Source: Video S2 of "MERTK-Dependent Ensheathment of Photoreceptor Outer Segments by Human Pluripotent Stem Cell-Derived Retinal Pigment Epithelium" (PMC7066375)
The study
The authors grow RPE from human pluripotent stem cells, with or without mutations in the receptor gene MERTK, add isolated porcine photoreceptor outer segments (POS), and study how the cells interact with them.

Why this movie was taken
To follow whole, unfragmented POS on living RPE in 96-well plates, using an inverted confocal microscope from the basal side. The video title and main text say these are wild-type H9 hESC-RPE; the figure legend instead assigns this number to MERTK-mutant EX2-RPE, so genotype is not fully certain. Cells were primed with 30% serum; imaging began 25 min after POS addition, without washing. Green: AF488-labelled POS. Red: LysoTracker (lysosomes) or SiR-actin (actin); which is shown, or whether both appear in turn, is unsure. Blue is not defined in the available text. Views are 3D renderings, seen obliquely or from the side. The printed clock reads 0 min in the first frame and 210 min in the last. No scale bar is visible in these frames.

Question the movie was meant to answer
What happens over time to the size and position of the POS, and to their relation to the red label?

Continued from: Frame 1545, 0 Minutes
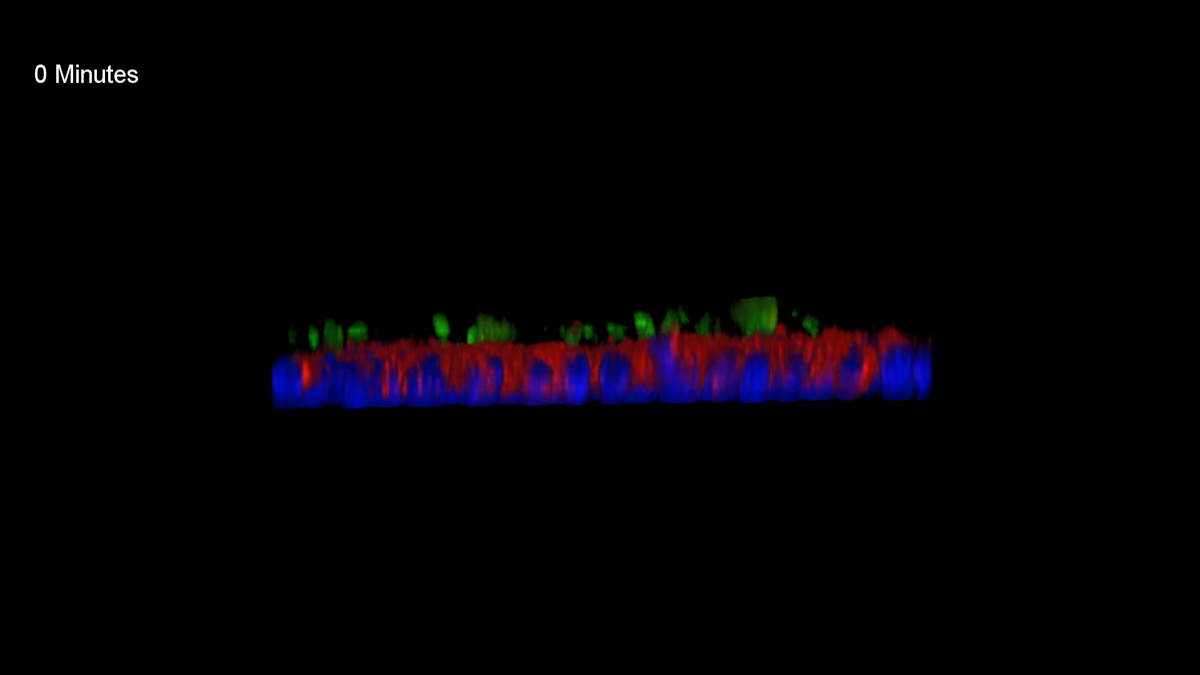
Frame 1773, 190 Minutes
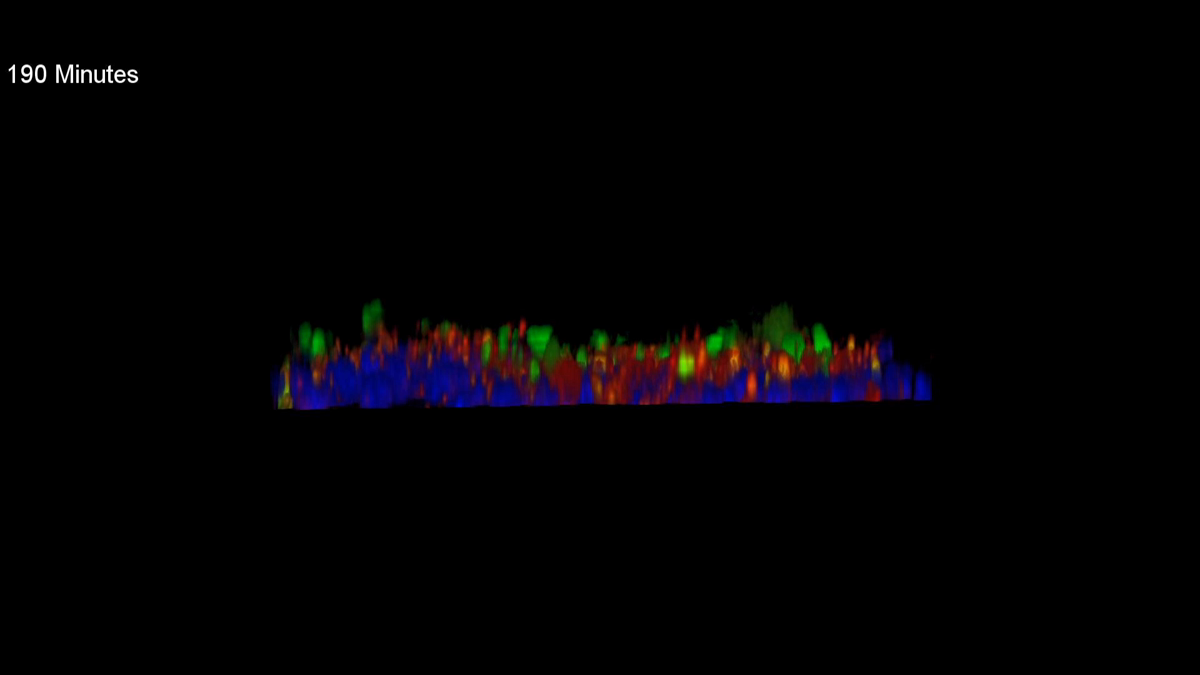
The RPE now sorts cargo by depth and acidity: outer segments above the sheet stay mostly LysoTracker-poor, while many at or below its apical border carry both labels. Small double-labelled pieces appear beneath the hazy body by 30 minutes and multiply by 65. Narrow ones reach nuclear depth, even near the base, by 95 to 125. This order fits engulfment, acidification and inward transport, although axial blur exaggerates their columnar shape and clefts remain possible.

A chunky POS near mid-sheet lies at the apical border around 125 minutes, then within the LysoTracker layer by 160 to 190, still strongly AF488-labelled, supporting uptake of large pieces. The hazy body gradually narrows and dims, perhaps shedding fragments to cells below.

LysoTracker falls unevenly and partly recovers mid-sheet, so uniform bleaching cannot explain my earlier "widespread loss"; dye redistribution or changing acidity probably contributes. Some LysoTracker-rich spots protrude apically, so label alone does not prove internalization.

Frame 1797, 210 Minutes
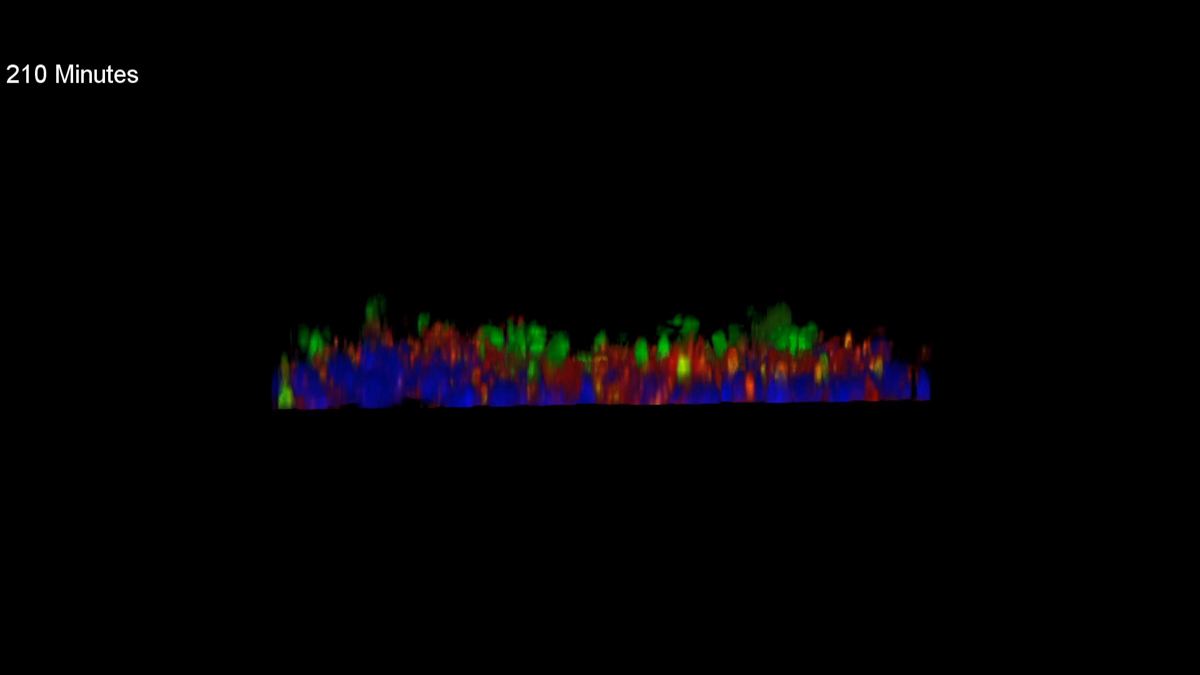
The RPE ends with two cargo pools that behave differently: LysoTracker-poor outer segments move about above the sheet, while double-labelled ones within it mostly hold their depth. Chunky POS along the apical border change neighbours and outline every few minutes from 195 minutes, and one small piece hovers well clear of the cells at 200 before it is no longer seen there. Much of this surface load is therefore probably weakly bound or still settling. I favoured a shift in imaged depth for the POS that appeared at 205 minutes, but this restless layer gives moving surface cargo more weight.

The chunky mid-sheet POS inside the LysoTracker layer dims at 205 and is bright again in the same place by 210, so the dimming was not digestion. Its stable position, like that of nearby LysoTracker-rich granules, fits retention in a phagolysosome, though a tight cleft remains possible. No net descent or clearance is evident, so uptake is still partial.

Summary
The RPE is a monolayer that binds shed outer segments (POS) apically, engulfs them using actin and digests them in lysosomes. Here hESC-RPE was followed in two probably separate preparations, stained for actin or acidic organelles. At 0 minutes (25 after addition) POS lay sparsely on the apical side. In the actin preparation they piled up mainly by 60 to 95 minutes. Some cargo reached nuclear depth from 20 to 60 minutes, and a few chunky POS gave way to smaller pieces between 70 and 210 minutes. The rising apical and lateral actin label probably reflects SiR-actin loading in large part, over existing cortex; in other tissue this dye takes hours to build up (PMC8303455).

In the LysoTracker preparation, double-labelled granules appeared near nuclei by 30 minutes and spread until about 125, consistent with phagolysosomes. One nucleus-sized POS clump was replaced by such granules, its basal side by 35 minutes and the rest by 160. At 210 minutes many chunky, LysoTracker-poor POS remained mobile above the sheet, while double-labelled cargo within it stayed put. Uptake and digestion therefore appear partial.

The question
The movie answers partly. Position is clearest: side views show POS above the sheet at 0 minutes, a thick apical layer with some deep cargo at 60 (actin), and double-labelled cargo within the sheet by 95 to 210 (LysoTracker). Size changes are local: beside one nucleus a smooth POS becomes lobed and then granular between 70 and 100 minutes, but the cutting step is not resolved, and large POS persist. Actin borders cargo, yet ordinary phagocytic cups, which need MERTK signalling in other RPE (PMC8394172), are not resolved. Overlap with LysoTracker grows, mainly from 30 to 125 minutes, and single POS gain the label in place at different times (by 65 and by 100), supporting acidification. Without a surface marker, internalization is inferred. The on-screen captions name hESC-RPE. In a companion movie captioned EX2-RPE (MERTK mutant), POS pile up above the sheet and most stay LysoTracker-poor between 125 and 190 minutes, so acidic delivery here probably depends on MERTK; that is one field, displayed differently. Its surface POS carry both labels at 0 minutes, a warning that overlap alone is not proof.

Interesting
1. One cell-sized actin column appears by 110 minutes and becomes a two-pronged goblet by 160, with small POS against it by 185 to 210. A matching actin-bright body lies at the very edge of the imaged field, so it may be a contracting or dying cell seen in section, less likely unusual phagocytic machinery. Confidence is low, since there is one example. Test: a larger field, membrane and caspase reporters, with myosin inhibition.

2. A bulky POS clump extends nearly to the base of the nuclei by 50 minutes, beside a gap between them. Cargo may be engulfed whole or slip into a cleft where junctions are weak. The descent is fairly certain, the route is not. Test: a membrane label, ZO-1 staining, and anti-AF488 quenching or electron microscopy.

3. LysoTracker covers about 60% less area by 30 minutes, even away from POS, then partly recovers. The label also roughly halves by 45 minutes in the EX2-RPE movie, where little cargo is acidified, so the fall is probably not caused by MERTK-driven uptake. Dye loss, bleaching or a general pH change remain. Test: no-POS controls, lower light exposure and a ratiometric lysosomal pH probe.

